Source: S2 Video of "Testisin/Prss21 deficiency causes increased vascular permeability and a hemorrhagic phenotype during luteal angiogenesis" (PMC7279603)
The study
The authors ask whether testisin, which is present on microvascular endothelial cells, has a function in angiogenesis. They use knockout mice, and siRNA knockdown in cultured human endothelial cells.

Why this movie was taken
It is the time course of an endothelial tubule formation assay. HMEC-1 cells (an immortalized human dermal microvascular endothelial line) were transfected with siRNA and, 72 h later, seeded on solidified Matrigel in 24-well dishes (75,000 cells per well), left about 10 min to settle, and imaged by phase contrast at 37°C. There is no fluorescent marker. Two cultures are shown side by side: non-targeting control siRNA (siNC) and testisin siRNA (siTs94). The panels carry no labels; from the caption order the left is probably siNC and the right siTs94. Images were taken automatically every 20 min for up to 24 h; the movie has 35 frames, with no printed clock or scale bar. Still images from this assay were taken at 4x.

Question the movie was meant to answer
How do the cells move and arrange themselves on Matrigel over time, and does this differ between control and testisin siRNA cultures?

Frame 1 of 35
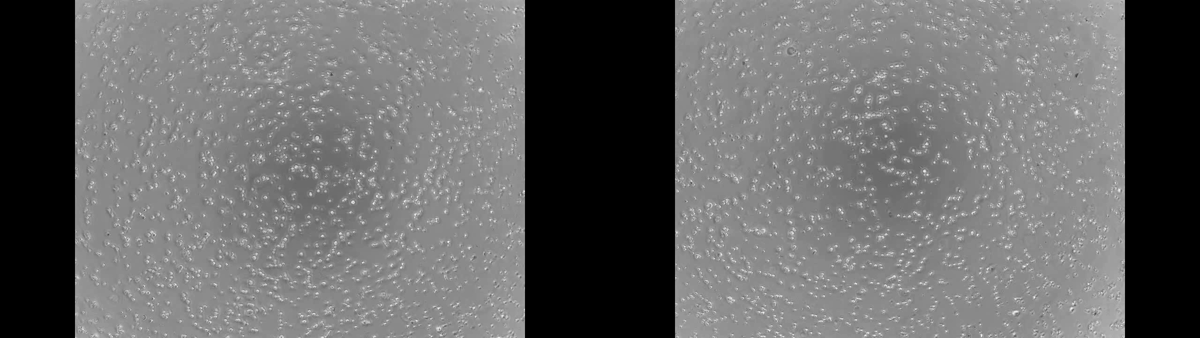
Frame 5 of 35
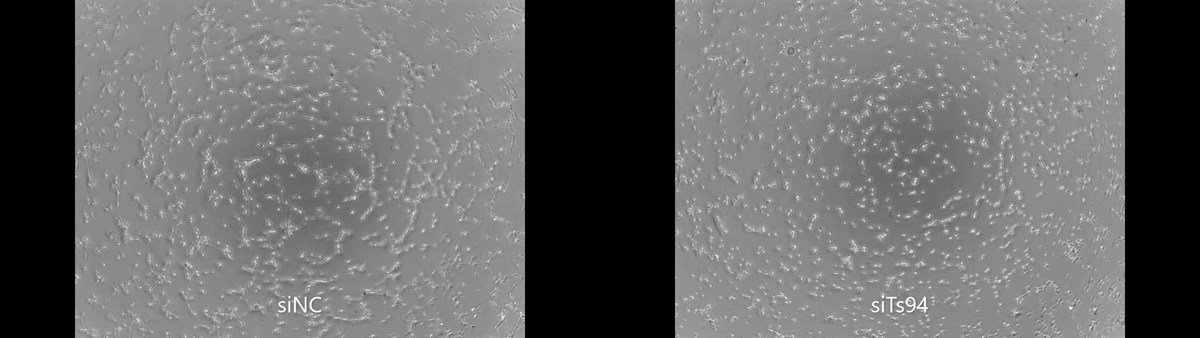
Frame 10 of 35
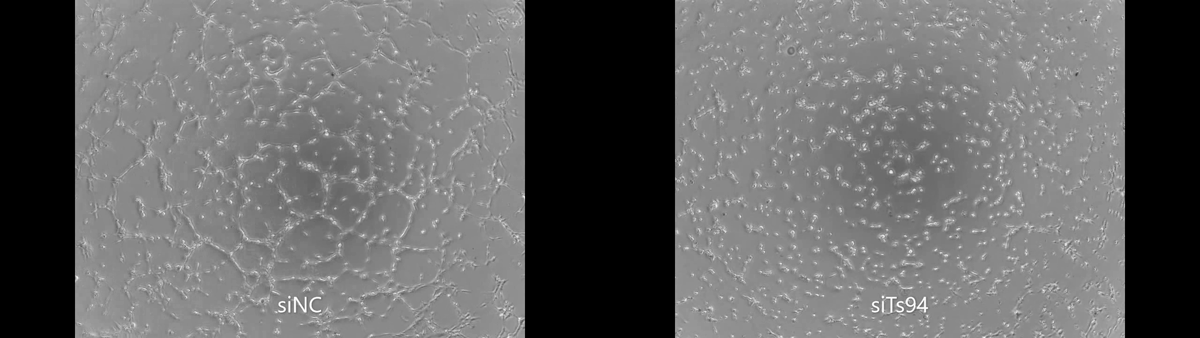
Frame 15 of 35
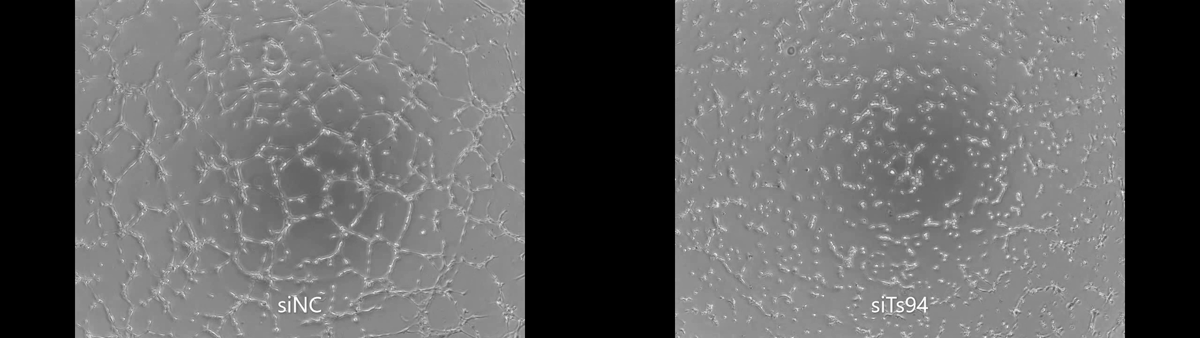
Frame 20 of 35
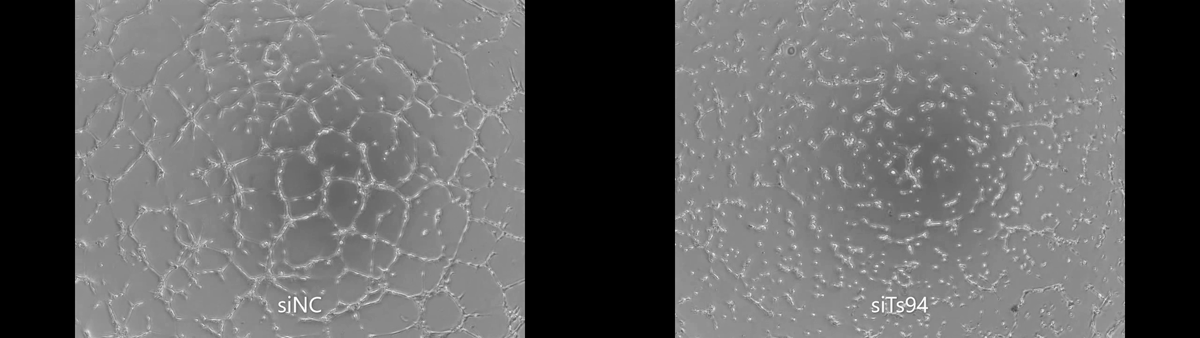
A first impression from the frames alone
Knockdown rows bead into compact clumps instead of stretching into cords or scattering. Frames: the siTs94 strand below the centre tightens by frames 5-6, parts by about frame 8, and each part draws into a compact cluster. The seeded row above and left of the centre also resolves into clumps by about frame 4. Established knowledge: how a cell row evolves depends on the balance of cell-cell cohesion, contractility and cell-matrix adhesion. Inference: if weak junctions were the only defect, the pieces should loosen into single cells. Compact remnants fit better with cohesion and contraction outweighing grip or spreading on Matrigel. This would point the testisin defect toward the cell-matrix side, although one junction could still fail while its neighbours hold.

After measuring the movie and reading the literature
One knockdown strand kinks, parts, then rejoins
In testisin-depleted blood vessel cells one strand really does part into two pieces, but the pieces later rejoin into a cord, beading is rare in every well, and the clearest difference from the control is that depleted strands seldom grow.

What could not be tested comes first: there is one well per condition, since the control panels of both movies are identical, and no marker of contact, adhesion or force. No cause can be assigned from this film.

The first reader saw a chain of siTs94 cells tighten, part and draw into compact clumps, and inferred that cohesion and contraction were beating grip on the matrix. The parting is real for the one strand named. Two chains meet at frames 5-6, making a strand about 0.3 mm long at lower thresholds, then kink and separate over frames 7-10 without drift. The right piece folds into an irregular, armed clump; the left stays a bar beside a pair of cells. Neither is a stable bead: they rejoin by frames 21-25 into an object up to 58 px long, tied to neighbouring cords. A parallel strand stayed elongated through frame 12, though it compacted late. The upper-left row divides, then becomes part of a branched cord.

Across wells, each strand was scored once per start frame and followed for three frames (threshold 8). Growth occurred in 51 of 120 control views, 11 of 91 with siTs94 and 18 of 98 with siTs67. Breakage occurred in 25 of 120, 32 of 91 and 36 of 98; beading in 6 of 120, 11 of 91 and 12 of 98. Two of these go partly against my reading: breakage and beading lean toward knockdown at every threshold, although few single comparisons are significant. The growth gap is weak from frame 1 and mostly non-significant at threshold 11. Broken strands were later covered by an object of at least the original length in 25 of 25, 28 of 32 and 21 of 36 cases.

So beading is a minority outcome in all three wells, and in these wells the larger difference is that knockdown strands seldom lengthen. This is the event-level face of the paper's own loss of tube length and failure to coalesce. The step to a matrix-side defect does not follow. Its premise, that weak junctions should release single cells, is contradicted by endothelium under VE-cadherin-blocking antibody, which forms isolated islands, and VE-cadherin loss is what the source measured. A grip defect is not excluded: the source text has no mention of integrins, laminin or spreading, and spectrin knockdown in the same cells altered adhesion, projections and VE-cadherin together.

What remains is small: in two knockdown wells, strands form and break, sometimes recover, and rarely grow. Replicate wells filmed every 1-2 minutes at higher magnification would decide more.

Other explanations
1. Cohesion/contraction outweighing grip on Matrigel (first reader): about 15%. For: right piece folds and shortens; beading about twice as frequent in the knockdown wells; simulated cells on very soft matrix contract and round up. Against: beading is only 11/91 and 12/98, no progressive rounding, arms re-extend and pieces rejoin. Not tested: adhesion, spreading, traction.
2. Weakened VE-cadherin junctions, which can coexist with the best explanation: about 45% as a contributor to the extra breakage. For: VE-cadherin protein about half, staining 3-5 fold lower, pY658 up. Against the first reader's premise that weak junctions must give single cells: VE-cadherin antibody makes mouse allantois endothelium form isolated islands. Not tested in this movie.
3. Cells in this strand only neared each other: about 20%. It is never one object at threshold 14; contact is unresolved at 4x.
4. Slower network formation: partly true for siTs94, which makes local cords by frames 20-28.
5. Well-to-well or off-target differences: not excluded for strand fates, with one well each; tube loss itself repeats in triplicate wells and 4 experiments with both siRNAs.

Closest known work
Nearest: PMC7279603 (source, opened): same movie, failure to coalesce, tube loss, VE-cadherin loss. Left as new: only the event-level detail that strands form, break and often regain length.
PMC2528254 (opened, passages): VE-cadherin antibody turns allantois endothelial networks into isolated islands. Same: clumps instead of network. Differs: explants on fibronectin, antibody, no testisin.
PMC6998227 (opened, passages): alpha-II-spectrin knockdown in HMEC-1 on Matrigel gives shorter, less stable projections, altered adhesion, less VE-cadherin, impaired tubes. Same cells and assay, different gene.
PMC4133044 (opened, passages): simulated cells round up on very soft matrix and form networks at intermediate stiffness. Closest support for the first reader; simulation only.
PMC12074657 (opened, passages): HMEC-1 time-lapse; cites collapse of networks on soft laminin matrices and warns that thin branches segment as breaks. No knockdown.

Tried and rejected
Drift and duplicate frames: rejected. Second independent control: rejected, identical panels. Progressive rounding: not found. 'Beading equal to control', suggested by the pooled count (8-10% vs 9-13%): withdrawn, since once-per-start counts lean toward knockdown. Pooled intervals in a check reuse the same strands and are not relied on. Positive control: thresholds 6-8 see the named strand shorten from 52 px to separate 16-19 px pieces by frame 10; threshold 14 never joins it. A check returned nothing and was rerun as a check. Gallery of the ten longest frame-5 objects per well was not blinded.

